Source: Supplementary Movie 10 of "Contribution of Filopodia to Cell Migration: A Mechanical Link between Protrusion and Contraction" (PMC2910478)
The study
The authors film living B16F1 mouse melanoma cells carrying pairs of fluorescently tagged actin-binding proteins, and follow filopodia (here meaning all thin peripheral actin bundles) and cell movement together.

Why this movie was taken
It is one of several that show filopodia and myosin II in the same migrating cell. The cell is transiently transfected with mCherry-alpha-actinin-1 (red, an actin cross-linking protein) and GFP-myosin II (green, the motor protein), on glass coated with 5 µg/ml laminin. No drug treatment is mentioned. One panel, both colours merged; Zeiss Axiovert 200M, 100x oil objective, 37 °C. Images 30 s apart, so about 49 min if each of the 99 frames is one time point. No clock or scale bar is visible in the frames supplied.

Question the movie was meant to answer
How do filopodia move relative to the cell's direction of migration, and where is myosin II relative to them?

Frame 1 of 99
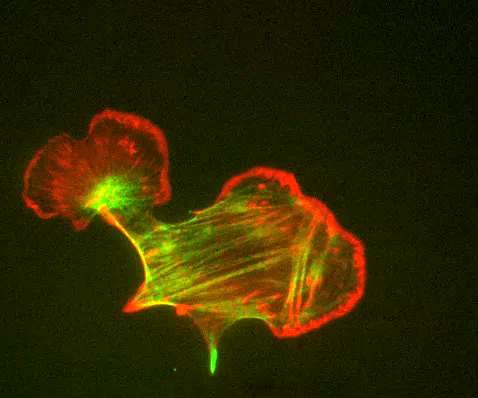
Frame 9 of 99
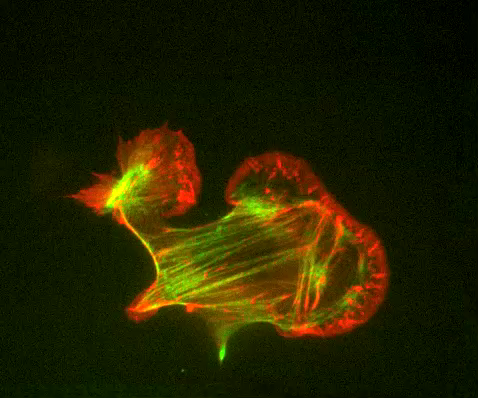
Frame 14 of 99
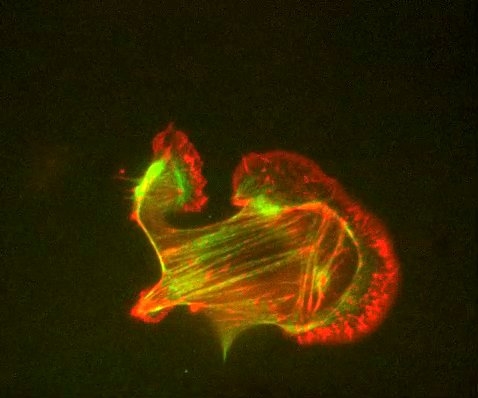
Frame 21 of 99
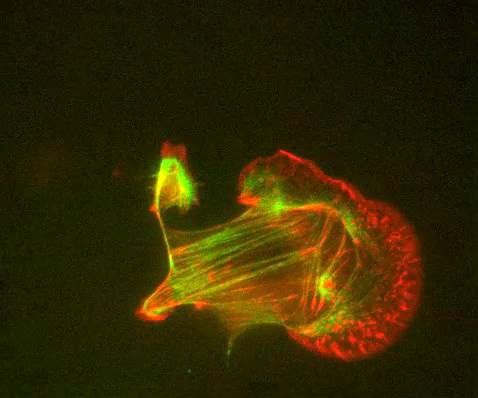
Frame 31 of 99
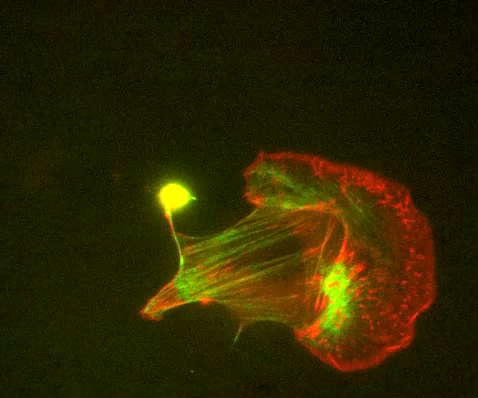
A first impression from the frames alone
One small alpha-actinin core with surrounding myosin, present from the start, appears to seed the whole contractile aggregate. Seen: a compact spot with both proteins already sits beside the inner bundles in frame 1. It stays almost in place, resolves into an alpha-actinin core with a myosin collar by frames 12-20, brightens, gains radial alpha-actinin streaks, and by 26-34 merges with the lower arc remnant into the dense aggregate that later becomes the band. Inference: the place where contractility concentrates may be set 10 min or more ahead by a pre-existing structure (a large adhesion, an actin star or a podosome-like core) that captures myosin filaments. The notes call its role unclear. The aggregate could instead have formed there only because the arc collapsed onto it.

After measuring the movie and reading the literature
Fixed spot gathers myosin as arc arrives
In one crawling melanoma cell (1 of 1 with these two labels), a small crosslinker-and-myosin spot that barely moves against the glass stays nearly unchanged for about nine minutes, then brightens and fuses with a second myosin patch while an arc moves in; whether the spot causes the larger contractile mass was not tested.

This rests on one event in one cell, and its causal part cannot be tested here: there is no ablation, adhesion marker or F-actin label, and no other opened movie carries alpha-actinin with myosin II.

What is seen. Behind the first leading edge, beside three steep bundles, a small alpha-actinin patch with myosin next to it is present from frame 1. After correcting about 17 px of field drift with a debris speck, it stays within a few pixels for 35 frames, like its neighbouring bundles. A streak of alpha-actinin runs into it. It may be an adhesion-linked bundle end, but that is inference.

The first reader's history needs changing. Myosin starts above the patch and forms a C-shaped collar later. Myosin around the spot is almost flat, 97 at frame 1 and 109 at frame 19, then reaches 192 by frame 27 while the rear body dims. Meanwhile an arc moves inward at about 1.5 px per frame, and a separate lower-arc patch gains myosin. At frame 25 the core holds about 74% and the lower patch 26% of the pre-fusion myosin; after fusion the mass doubles by frame 34. It later advances, leaving the core site dim.

So the spot is not the only source, and 'seeds the whole aggregate' is not shown. I favour a fixed node as one of at least two gathering places for myosin as the arc retracts (about 50%). A single seed (25%) and coincidence (20%) remain open.

Evidence against my reading: the rise begins while the arc is still about 20 px from the core centre; the core has most of the pre-fusion myosin; and the bright late point at (319,292) is so close to the core that it may be its own growing collar. Fixed-position comparison of 22 listed early myosin maxima leaves only the core and the lower-arc site brighter, but maxima in moving regions are unfairly scored. The collapsing left lobe had a bright early hub that may have moved with it, so it cannot serve as a seedless control.

Elsewhere, 1 of 3 other myosin-labelled movies shows a myosin knob growing into a compact mass (Movie 4), and a second concentration in that movie has no visible seed. Movies 7 and 8, coarsely sampled, show none.

The paper already reports a myosin knob at filopodium bases preceding arcs but not this spot; Figures 6 and 7 were opened. Rearward coalescence of myosin is established. What is new is a single time course. Green saturation after frame 21 limits late numbers.

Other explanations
1) Single seed sets place and timing, as first read: about 25%. For: same site, 64-74% of pre-fusion myosin, collar before arc arrival, late maxima at or next to it. Against: about 9 min almost without growth, separate lower patch, and the mass later leaves the site; only the 7th brightest early maximum, though several brighter ones lie in moving or retracting parts, where a fixed-position measure exaggerates fading.
2) Coincidence, arc collapse would have made the mass there anyway: about 20%. For: timing; lower patch gains without an obvious frame-1 core. Against: the core has its own collar before the arc arrives. The left-lobe aggregate, which I first used here, does not decide it: green at its final position was low early (25-32), but the brightest early myosin hub in the cell lay in the same moving lobe (108,186), so a mobile precursor is possible.
3) Imaging effect: about 5%. Drift was measured and removed; rear-body green falls while the core rises. Local thickening or focus change is not excluded in widefield.
4) Podosome-like core: low, untested; the collar is open and the core joins a bundle.

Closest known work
Nearest, opened: PMC2910478 itself. Same: a myosin knob at a bundle base precedes larger myosin-rich actin structures. Differs: actin label, at filopodium bases, no stationary alpha-actinin node or mass.
PMC3396643 (opened at passages): myosin II filaments form in lamella, flow rearward and gradually coalesce into large assemblies; cites cluster or filopodial-seed models for nascent stress fibres. Differs: no tracked stationary node.
PMC7877910 (opened at passages): myosin pulses build cortical stress fibres and reinforce adhesions; reviews arcs flowing inward, fusing and associating with adhesion-linked bundles. Differs: pulses mostly under the nucleus.
Abstract only: PMC4714978 (arc fusion loading adhesions), PMC2535565 (adhesions and actin flow), PMC5708734 (cortical actin nodes), PMC5316839 (actin stars and asters, not primarily myosin driven).
Left as new: one cell's time course of a substrate-fixed alpha-actinin node with a myosin collar that gains myosin and fuses with a second patch.

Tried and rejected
First import failed. The tracker in a check was frozen after frame 26; a check repeats it in the debris frame. Automatic debris search locked onto cell signal in frames 1-7; corrected by eye and re-tracking. Exposure as cause of the rise: rejected, rear body falls. Withdrawn from my first draft: the 27-maxima count (22 were listed), the late maximum at (319,292) as independent of the core, and the left lobe as an aggregate without precursor. Two literature leads (asters, keratocyte clusters) gave no closer case.

